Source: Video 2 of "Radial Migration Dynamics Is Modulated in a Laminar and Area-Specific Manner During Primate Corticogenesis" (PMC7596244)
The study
The authors keep slices of embryonic cynomolgus monkey visual cortex alive in culture, label dividing progenitors and their progeny with an EGFP retrovirus, and film young neurons to compare how those destined for different cortical layers and areas (17 and 18) move.

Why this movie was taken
It is a single-cell example of a neuron destined for the upper (supragranular) layers in area 17, from a slice of about embryonic day 78. Two-photon imaging; white signal is EGFP in infected cells and their progeny. Labels mark the outer subventricular zone (OSVZ, a germinal zone, bottom), outer fiber layer (OFL, middle) and subplate (SP, top); white lines separate them. An added arrow points to the cell body of the followed neuron; its colour is the authors' annotation of that cell's behaviour. One frame every 1.5 h, about 49.5 h in total; recording of such slices began about 96 h after infection. No scale bar or clock is visible in the frames seen.

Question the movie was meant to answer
How does an individual labelled neuron behave over time in the slice: where does it go, if anywhere, and how does its movement vary?

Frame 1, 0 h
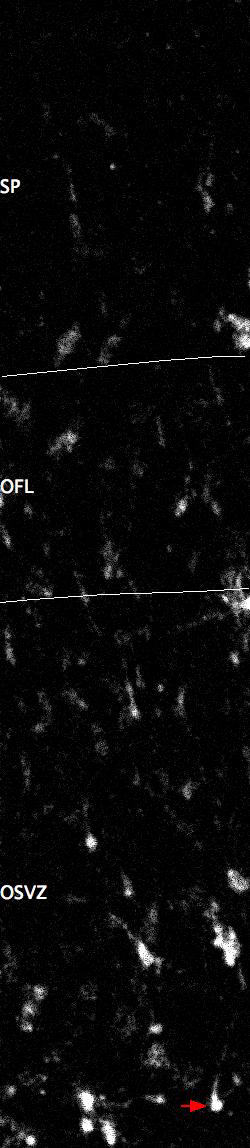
Young neurons born in the germinal zones of fetal visual cortex must travel outward to the cortical plate, beyond the top of this view. In primate cortex, progenitors in the OSVZ, including outer radial glia, supply many upper-layer neurons. Their daughters typically become bipolar, extend a leading process toward the pia and climb along radial glial fibers, the nucleus advancing in jumps as microtubule motors and actomyosin pull and push it forward. Here they must cross the axon-rich OFL and then the SP. The retrovirus integrates only in dividing cells, so EGFP marks infected progenitors and their descendants, leaving most of the tissue dark. The movie asks whether one such neuron advances steadily, pauses or turns back.

At the start, the followed neuron sits deep in the OSVZ, with a compact soma and a thin process pointing toward the SP, so it already looks polarized for radial migration, although one frame cannot show movement. A faint fiber farther along its path may be the same process or a neighbor's. Labeled cells are brightest and most clustered in the OSVZ, probably mixing progenitors with new neurons; one has a thick, oblique process. Slender, radially aligned cells in the OFL and SP suggest that other cells have already taken this route.

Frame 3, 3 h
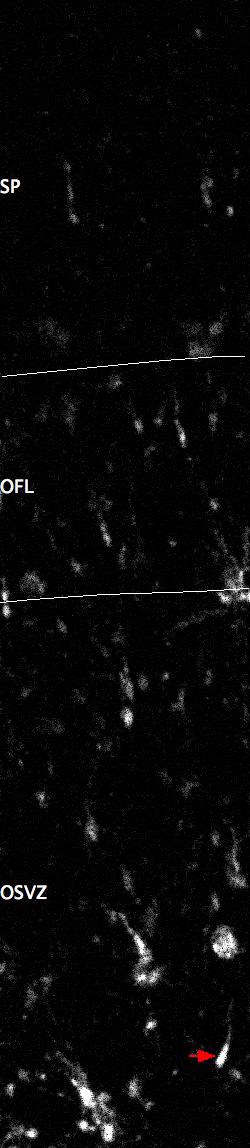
The followed neuron has begun climbing toward the SP, and its advance is uneven. Its soma barely shifts during the first 1.5 h while the leading process becomes easier to trace, then moves forward by more than its own length by 3 h. This supports the earlier suggestion that the cell was already polarized for radial migration. The wait followed by a jump fits saltatory locomotion, in which the leading process probably secures a hold before the nucleus is pulled and squeezed forward. The soma, compact at the start, is now drawn out in line with its process, as expected of a cell in transit, although the nucleus and cytoskeleton are not labeled.

The OSVZ cell with the thick, oblique process stays largely in place while its lower end changes shape, so it may be a progenitor rather than a migrating neuron. A bright neighbor above the followed neuron rounds up and remains single; approaching division is possible, but so is stress or death.

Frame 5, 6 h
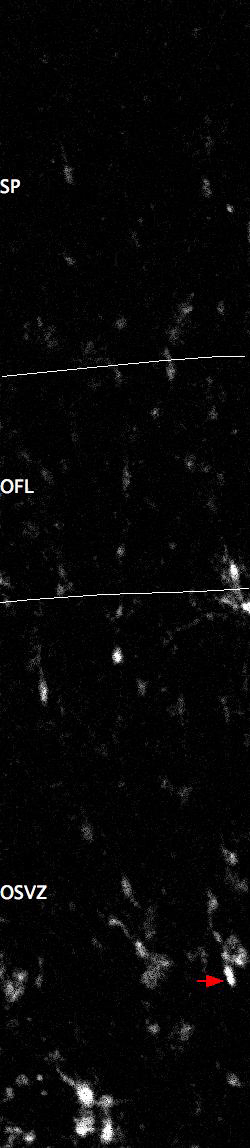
The followed neuron keeps climbing through the OSVZ, with a larger step in the first 1.5 h than in the second. By 4.5 h its soma has reached roughly where its leading process ended at 3 h, and the visible process is shorter. This fits the nucleus being drawn along a path the process had already laid down. The soma is compact after that step and drawn out again by 6 h, probably as it deforms in transit.

Its axis has also swung to the other side as it reaches the large rounded neighbor. A thin process passing beside that cell may be its own, in which case it is steering around an obstacle, but a neighbor's fiber would look similar. The rounded cell becomes irregular and patchy without resolving into two daughters, so its fate remains open.

Other spindle-shaped cells also appear to advance, including one reaching the OFL–SP border, supporting active outward traffic along this route.

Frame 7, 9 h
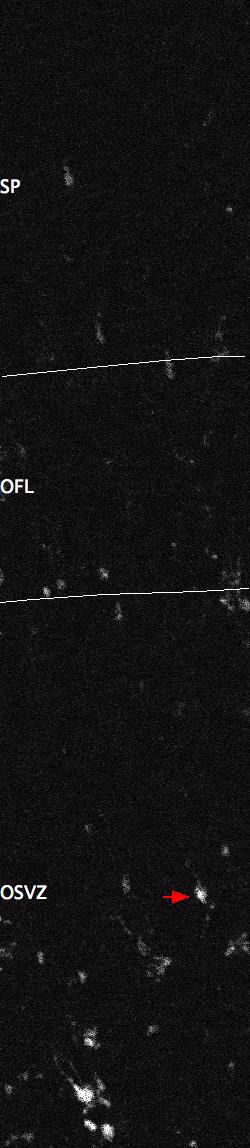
The followed neuron clears the rounded neighbor and keeps climbing through the OSVZ, again with a larger step in the first 1.5 h than in the second. At 7.5 h a long leading process reaches far ahead of the soma, thickened and apparently forked just in front of it. By 9 h the soma sits on that process's path, slightly beyond the thickening. This strengthens the view that the process seen at 6 h was its own and that the cell steered around its neighbor. The thickening could be the dilation that in migrating cortical neurons forms before the nucleus elongates and moves (PMC5532600), or an overlapping cell. The process's fading at 9 h is not evidence of retraction, because the whole field is dimmer.

The rounded neighbor stays behind. At 7.5 h it is a single crescent with a dim center, and the separate patches at 9 h are probably what remains of that outline in the dim image, so they are not evidence that it divided or broke up.

Traffic elsewhere is uneven: spindle-shaped cells in the upper OSVZ appear to advance to the OFL border, and one probably crosses it, while a cell at the OFL–SP border and another within the SP barely move.

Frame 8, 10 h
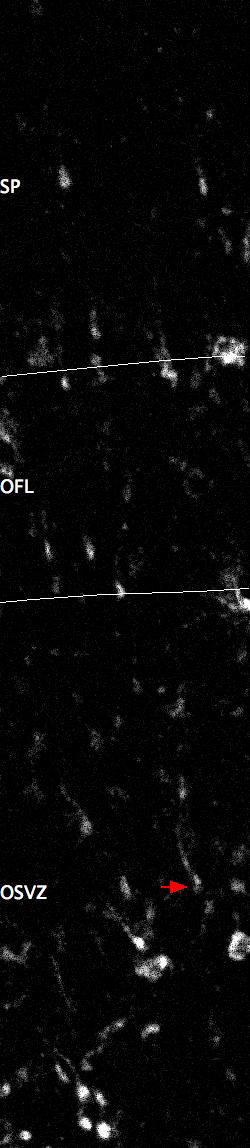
The followed neuron has slowed, its soma advancing less than its own length while its leading process reaches far toward the OFL. The process runs smoothly out of the soma and extends several soma lengths ahead to a brighter swelling, which could be part of it or another cell lying in line. So the fading at 9 h was not retraction. The cell has kept its polarity and probably its direction, as expected between nuclear jumps, when the leading process explores or anchors before the next pull.

Nearby spindle-shaped cells are not slowing in step: two in the lower OFL probably move deeper into it, and one just below reaches the OSVZ–OFL border. Another beside the followed neuron and several at or within the SP hardly move. Pace therefore seems to be set largely cell by cell.

Many cells, including large rounded ones, appear abruptly in all layers, probably from a change in imaging depth or contrast. I would not read them as arrivals, nor the followed soma's dimness as EGFP loss.

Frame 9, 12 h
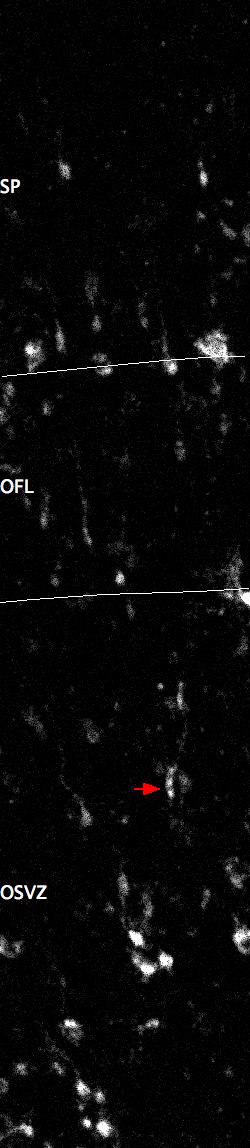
The followed neuron makes a long jump, its soma advancing about five of its usual lengths in a single interval after the slow step before it. The pause was probably preparation: the process had already reached ahead, and the nucleus followed roughly along it. The soma is drawn out along its path, as expected of a cell still in transit. It comes to lie beside, rather than in, the place of the swelling seen at 10 h. A fainter body remains there, where a dim cell could already be made out several hours earlier, so the swelling was probably this stationary cell lying along the route. The spindle-shaped body ahead also lies where a dim cell was visible before, and a thin process joins it to the followed soma's path.

Neighbors keep their own pace. One OFL cell extends a long process toward the SP while its soma advances only slightly, and cells within the SP barely move.

The rounded neighbor left behind is still one body with a dim center, so no division is seen. Two bright, compact bodies lie instead just below the cell with the thick, oblique process, where a single broad body was before; division is possible there, but so are overlapping cells.

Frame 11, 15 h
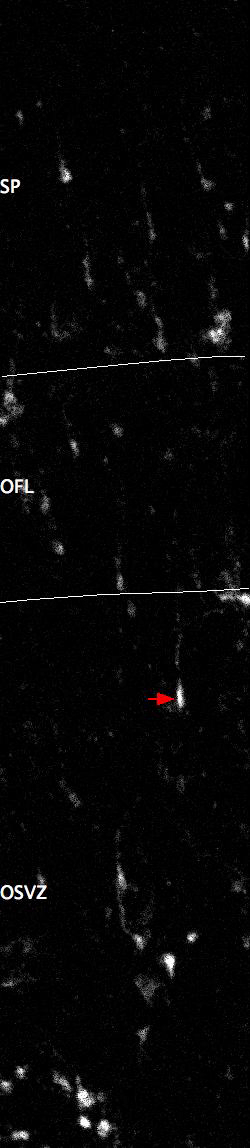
The followed neuron keeps climbing and now approaches the OFL, taking two steps of similar size, each about two soma lengths, without the near-halt seen before the last jump. At 14 h its leading process is thickened just ahead of the compact soma, and by 15 h a narrower soma occupies that place. That sequence would fit the nucleus moving into a dilation, but a dim, stationary cell has lain at the same spot since before the neuron arrived, so part of the thickening is probably that cell seen through or behind the process. The fainter body beside the 12 h position stays behind. The thin process now reaches about to the OSVZ–OFL border, so it probably meets the axon-rich layer before the soma does.

In the OFL, the cell that had sent a long process toward the SP now brings its soma along. A neighbor near the OSVZ border also has a long process but stays put, so extending a process does not guarantee immediate movement.

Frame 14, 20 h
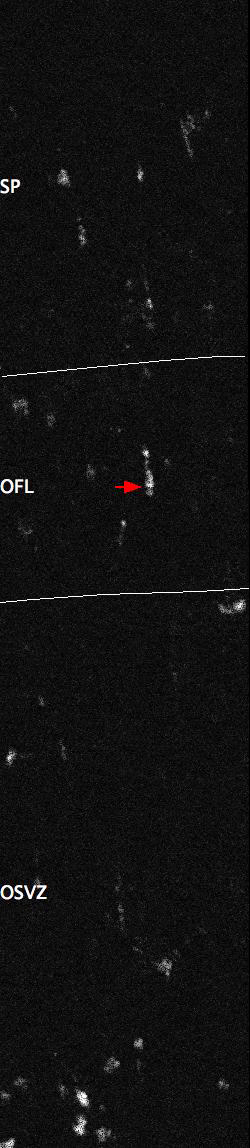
The followed neuron crosses from the OSVZ into the OFL without stopping at the border, so the change from germinal zone to axon-rich tissue is not a barrier to it. By 16 h it has made its longest jump yet, about six of its usual soma lengths in one interval, and lies just inside the OFL, elongated and tilted. It then slows sharply: at 18 h the soma is compact and only about one length farther on, while a long, thin process runs ahead. By 20 h the soma has jumped several lengths along that process's path, stretched again, with a bright swelling just in front. This repeats the pattern of reaching, slowing and jumping, and the swelling may be the next dilation. The sideways drift probably reflects a bent guide fiber or steering among axons, neither of which is labeled.

The nearby OFL cell that had a long process but stayed put now advances in smaller steps, so its process may simply have led its soma by longer. In the SP, one cell moves up while another holds position and rounds. The dimmer field at 20 h makes lost processes unreliable.

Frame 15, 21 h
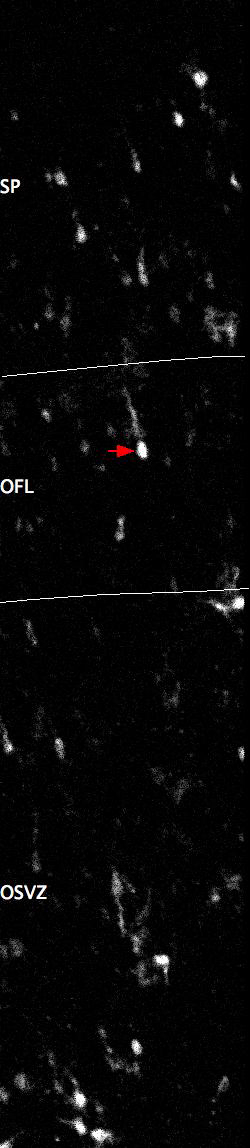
The followed neuron takes another step through the OFL, its soma now lying almost exactly where the bright swelling sat in front of it at 20 h. This strengthens the reading of that swelling as a dilation of the leading process that the nucleus then entered, although a separate cell cannot be wholly excluded without a nuclear label. The soma has gone from stretched to compact, as expected once the nucleus has been drawn in and the rear has caught up. The leading process broadens just ahead of it, then narrows and bends toward the SP, nearly reaching the OFL–SP border. The cell is probably already preparing its next move, with its process again reaching the next layer before its soma does.

The OFL neighbor behind it hardly moves, and two SP cells also hold their places, while another spindle-shaped SP cell probably advances. Many cells look brighter because the whole image has recovered from the dim 20 h frame.

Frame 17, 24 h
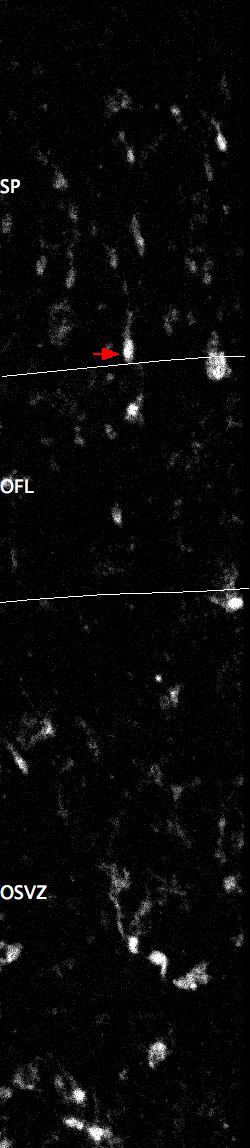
The followed neuron crosses from the OFL into the SP without a visible halt, taking two steps of about two soma lengths each. As at the previous border, its process enters the new layer first: at 22 h a thin process already reaches into the SP, while the soma is tilted into a thick process base. By 24 h the arrowed soma is elongated just inside the SP, with its process again pointing outward. The nucleus probably follows this process across, so the axon-rich layer has not blocked or reversed the cell.

Two smaller bodies trail in line at 22 h, and by 24 h a bright body occupies nearly the followed soma's former position. It may be another neuron using the same route, which leaves some uncertainty about identity between these frames.

The OFL neighbor takes a small step, then nearly stops, while an SP cell advances steadily. A large, irregular cell near the OFL–SP border becomes compact and shifts backward, behavior unlike radial migration; its identity is unclear.

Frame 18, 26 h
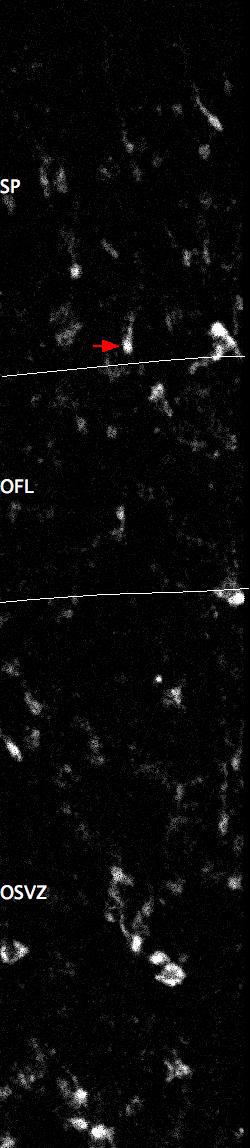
The followed neuron nearly halts just after entering the SP, its soma advancing less than half its own length after the two long steps that carried it across the border. It still looks bipolar and outward-directed, with a thick process running ahead of a compact soma, so this is probably a pause between nuclear jumps rather than lost polarity. It also slowed just after entering the OFL. The SP's matrix, axons and early-born neurons could be slowing it, but one interval cannot separate that from its usual rhythm.

A spindle-shaped cell farther out in the SP probably advances, so the slowing is not general, while the OFL neighbor stays put. The bright body behind now lies to the side of the followed neuron's path, if it is the same cell, which weakens my suggestion that it shares the route.

The large, irregular cell reverses direction, moving into the SP and spreading thick, bent branches, one back into the OFL. Such quick remodeling suggests microglia or another glial cell, though no marker identifies it.

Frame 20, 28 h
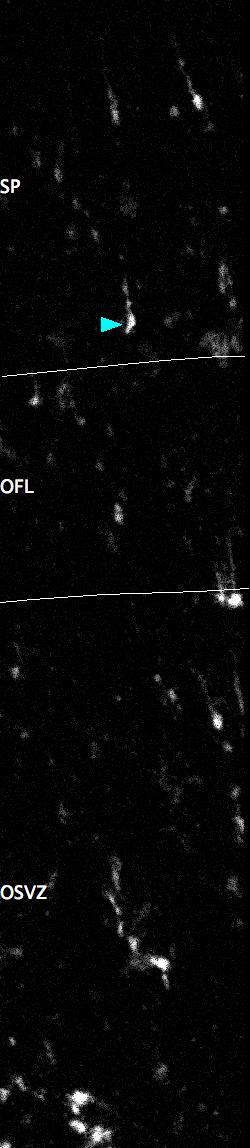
The followed neuron stays paused for another 1.5 h, then takes one modest step through the SP, slightly more than one soma length. During the halt the soma is compact while the leading process swells just ahead of it, beyond a narrow neck. By 28 h the soma, now stretched with a tapered rear, occupies that place, and the process ahead is longer and thinner. This again fits the nucleus being drawn into a dilation, and it supports reading the stop as preparation rather than lost polarity. At 28 h the authors' marker changes to the one they use for a pausing neuron, so they score a pause from here, although the soma was already almost still from 24 to 27 h and has just stepped. The step is shorter than those across the OFL, perhaps because SP tissue slows it, but one step cannot show that.

Farther out, two SP cells advance first and then nearly stop, so their rhythm is offset from this neuron's. The OFL neighbor still hardly moves. The large, irregular cell changes shape again and fades, probably partly leaving the focal plane.

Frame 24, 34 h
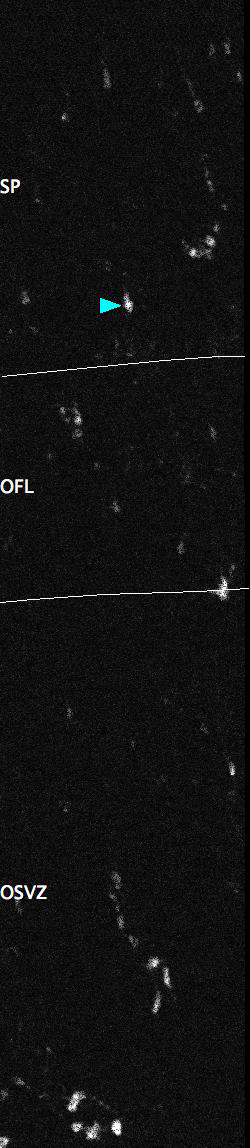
The followed neuron stalls in the lower SP, its longest halt so far: its soma holds essentially the same position from 28 to 33 h, then by 34 h advances about one soma length. The small shifts during the halt are no larger than the movement of its surroundings. The compact, rounded soma keeps a long process pointing outward at 30 and 33 h, so it has stopped moving its nucleus without losing polarity. No clear swelling forms ahead of the soma, so this looks less like preparation for a jump. Cues or contacts in the SP may be holding it, though the cell's own program could too. The authors mark this whole interval as a pause. It extends the near-standstill at 24–27 h, interrupted only by the single step at 28 h.

Farther out, one SP neuron creeps forward while another stays put, and the OFL neighbor is still almost stationary. Meanwhile another neuron climbs out of the OSVZ, crosses the border between 32 and 34 h and ends inside the OFL, probably covering more than eight soma lengths while the followed neuron gains about one. The slice therefore still supports fast migration. The uniform dimming at 34 h makes the followed neuron's shorter process unreliable.

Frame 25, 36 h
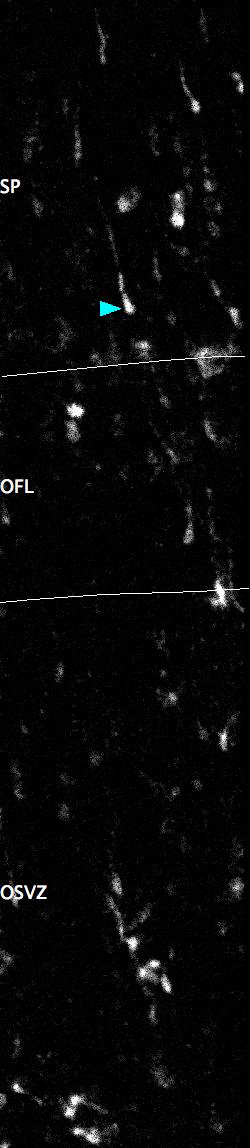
The followed neuron is still stalled in the lower SP, its soma keeping the small gain made by 34 h but going no farther. It remains strongly polarized: a tapered soma runs into a thick process base, and a thin process continues in line for several soma lengths toward the cortical plate. The short process at 34 h therefore reflected dim imaging rather than retraction. Outward reach and nuclear movement are uncoupled here, so the cell has probably kept its guidance and adhesion while the machinery that pulls the nucleus is idle or held back. The tapered base could precede another jump, but no separate swelling has formed.

The stall is not shared by the whole SP: one neuron farther out appears to advance by about a soma length, while another with an equally clear process stays put. An upper OSVZ cell also moves toward the OFL. In the OFL, the long-stationary neighbor is no longer visible although the field has brightened, so it has probably moved or left the focal plane, while the neuron that recently entered from the OSVZ gains about one length. The branched bright body in the SP seems to compact and shift outward, consistent with the glia-like cell seen earlier, though its identity across the gap is uncertain.

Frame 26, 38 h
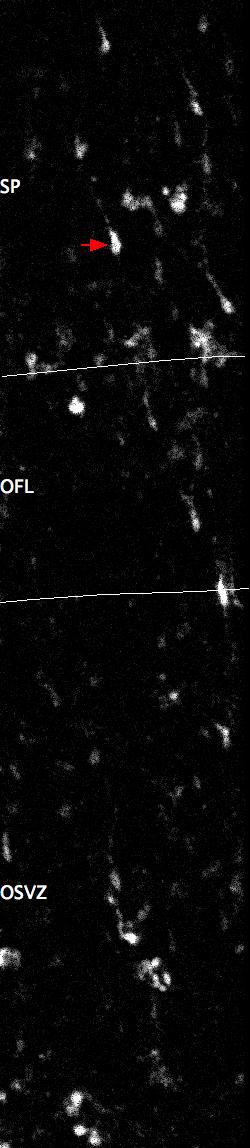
The followed neuron ends its long stall and resumes climbing through the SP, its soma advancing about three soma lengths in one interval, comparable to its longer steps across the OFL. The stall was therefore a reversible pause, not arrest or arrival at a final position. The soma now lies along the line its leading process held at 36 h, beyond the thickened base, so the nucleus probably entered that base and was pulled on through it. No separate swelling was caught beforehand, but one could form and be used up within 1.5 h. The soma is spindle-shaped, with a thin process still leading outward. The authors' marker changes back from pausing to migrating.

The SP itself evidently does not force slow movement. Two neurons farther out hold position while this one jumps, so the trigger is probably intrinsic or very local. In the OFL, the neuron that recently came up from the OSVZ edges forward by less than one length, its process already reaching ahead.

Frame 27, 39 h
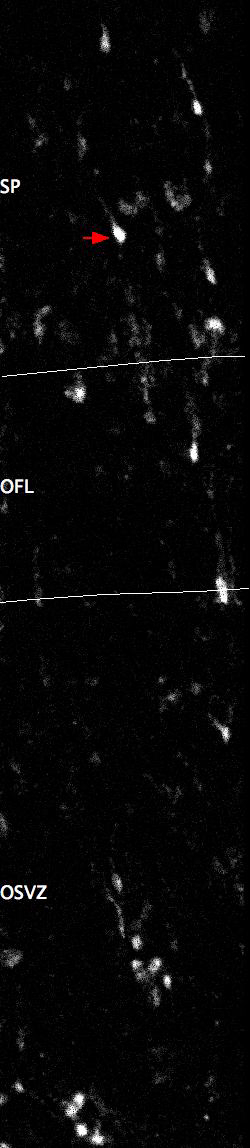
The followed neuron slows again right after its three-soma-length jump, its soma creeping forward by about half its own length. The soma goes from spindle-shaped to compact, as expected if the nucleus has caught up and the rear has been drawn in. A tapered front still leads into a process pointing outward, so polarity persists. Only its base is clear now, which could mean shortening or the tip leaving focus. The authors' marker still denotes migration, so they count this brief slowing as part of the faster phase, unlike the long stall.

Other neurons are jumping meanwhile. A lower SP neuron advances well over one soma length along the line its long process held at 38 h, the same process-first pattern. The OFL neuron that had edged forward now advances more than three soma lengths, while two outer SP neurons hold position. Timing therefore still looks set cell by cell.

Near the OFL–SP border, a bright, irregular body gives way to a rounded one, probably the glia-like cell remodeling, though overlapping cells are possible.

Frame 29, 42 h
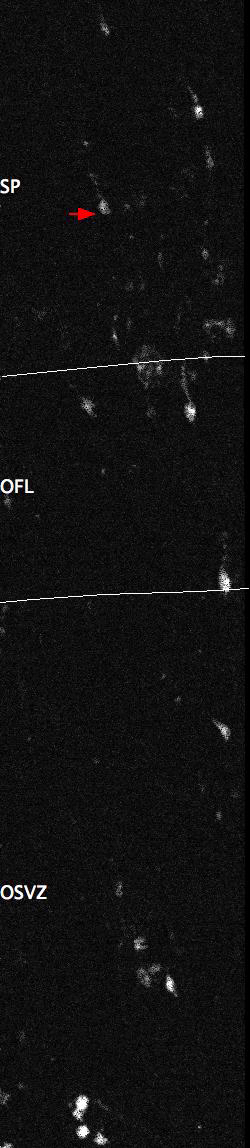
The followed neuron makes one more step through the SP, then nearly stops. By 40 h its soma has advanced roughly one and a half of its own lengths along the line its process held at 39 h, and it is drawn out with a tapered rear, as expected while the nucleus is pulled forward. By 42 h it has hardly moved and looks more compact, though dim imaging makes its outline less certain. A thin process still points outward, so polarity persists and this is probably another pause between jumps. The authors' marker is unchanged, so they apparently still count it as the faster phase.

An OFL neighbor shows the same process-first order: at 40 h its long process crosses into the SP while the soma gains less than a length, then the soma jumps farther by 42 h. A lower SP neuron probably advances about one length and stops, while outer SP neurons creep or hold. With the whole field dimmer at 42 h, vanished faint cells are not evidence of loss.

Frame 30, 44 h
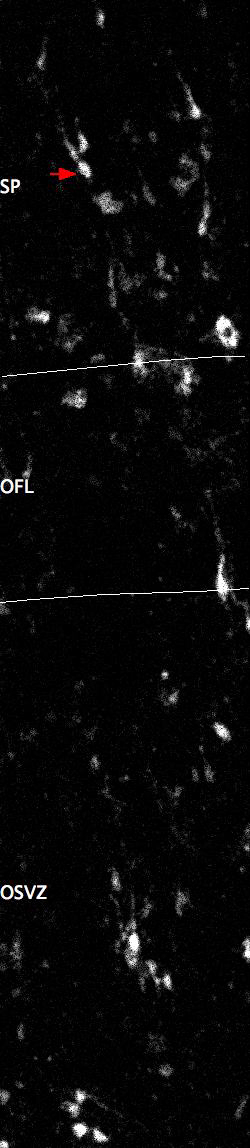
The followed neuron ends its brief pause and jumps outward through the SP, its soma advancing about two of its own lengths in one interval. Its path tilts to the side its process pointed at 42 h, so the halt again looks like a rest between nuclear pulls. A second bright body lies just ahead, almost touching the soma, with a process leading on outward. It may be a dilation of the leading process about to receive the nucleus, or a second neuron on the same route. The unchanged marker fits the faster phase.

A spindle-shaped neuron in the lower SP probably also advances about two lengths, while an outer SP neuron stays put. The neuron at the OSVZ–OFL border holds its soma almost still behind a long process, so reach and nuclear movement remain separable.

Large cells, including a ring-shaped, possibly glial one, stand out mainly because depth or contrast changed; I would not call them arrivals. They also obscure the OFL neighbor that jumped at 42 h, so its next step is uncertain.

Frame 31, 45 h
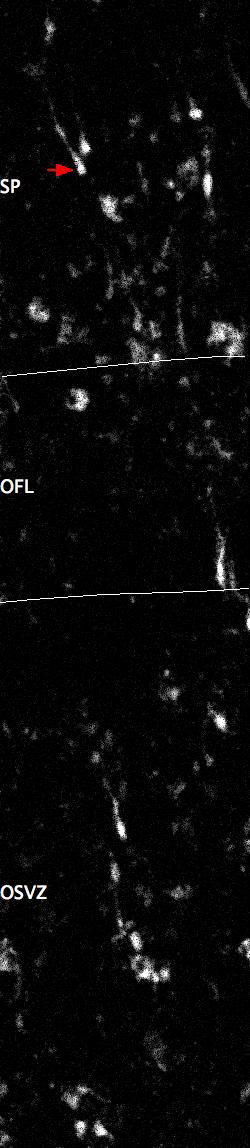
The followed neuron pauses again after its two-length jump, its soma barely moving while its leading process stays engaged. A thick base leaves the narrowed soma and continues as a long, tilted process several soma lengths toward the cortical plate, so this again looks like reach without nuclear pull. The unchanged marker shows that the authors still count this stop within the faster phase. The bright body ahead at 44 h now lies beside this process, with a faint process of its own, so it is more likely a second neuron than the dilation I proposed.

Another SP neuron advances about two soma lengths meanwhile, into the line of its own process, while one farther out stays put, and the neuron at the OSVZ–OFL border creeps forward behind its long process. In the OSVZ, a spindle-shaped cell appears ahead of the bright cluster, probably after a jump, though its origin is uncertain. The ring-shaped cell loses its hollow center and spreads into irregular lobes, a rapid remodeling that fits glia better than a migrating neuron.

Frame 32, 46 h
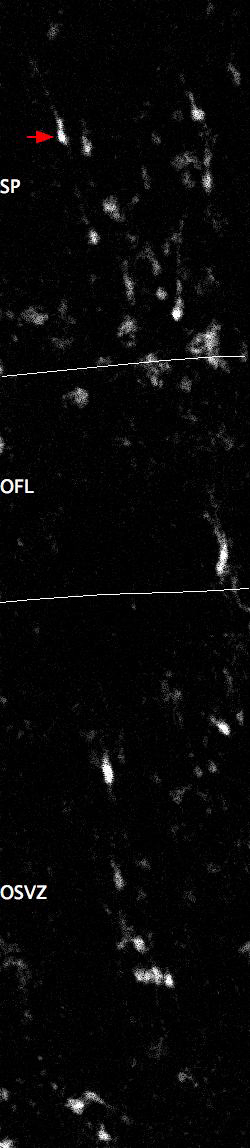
The followed neuron ends its pause and jumps through the SP, its soma advancing about one and a half to two of its own lengths along the tilted path its leading process held at 45 h. The stop was therefore another rest between nuclear pulls. The soma now sits roughly where that process ran, with a short thick base and a thinner process still pointing to the cortical plate. The bright body beside it stays behind, which settles that it is a second neuron and not a dilation of this one. The unchanged marker fits the faster phase.

In the OSVZ, the spindle-shaped cell ahead of the bright cluster advances about two lengths, which supports its being a migrating neuron. A lower SP neuron probably gains about one length, its soma now compact behind a long process, although sharper focus contributes. Two outer SP neurons hold position, and the neuron at the OSVZ–OFL border only creeps. The lobed, probably glial cell at the OFL–SP border rearranges again, with an arm reaching back into the OFL.

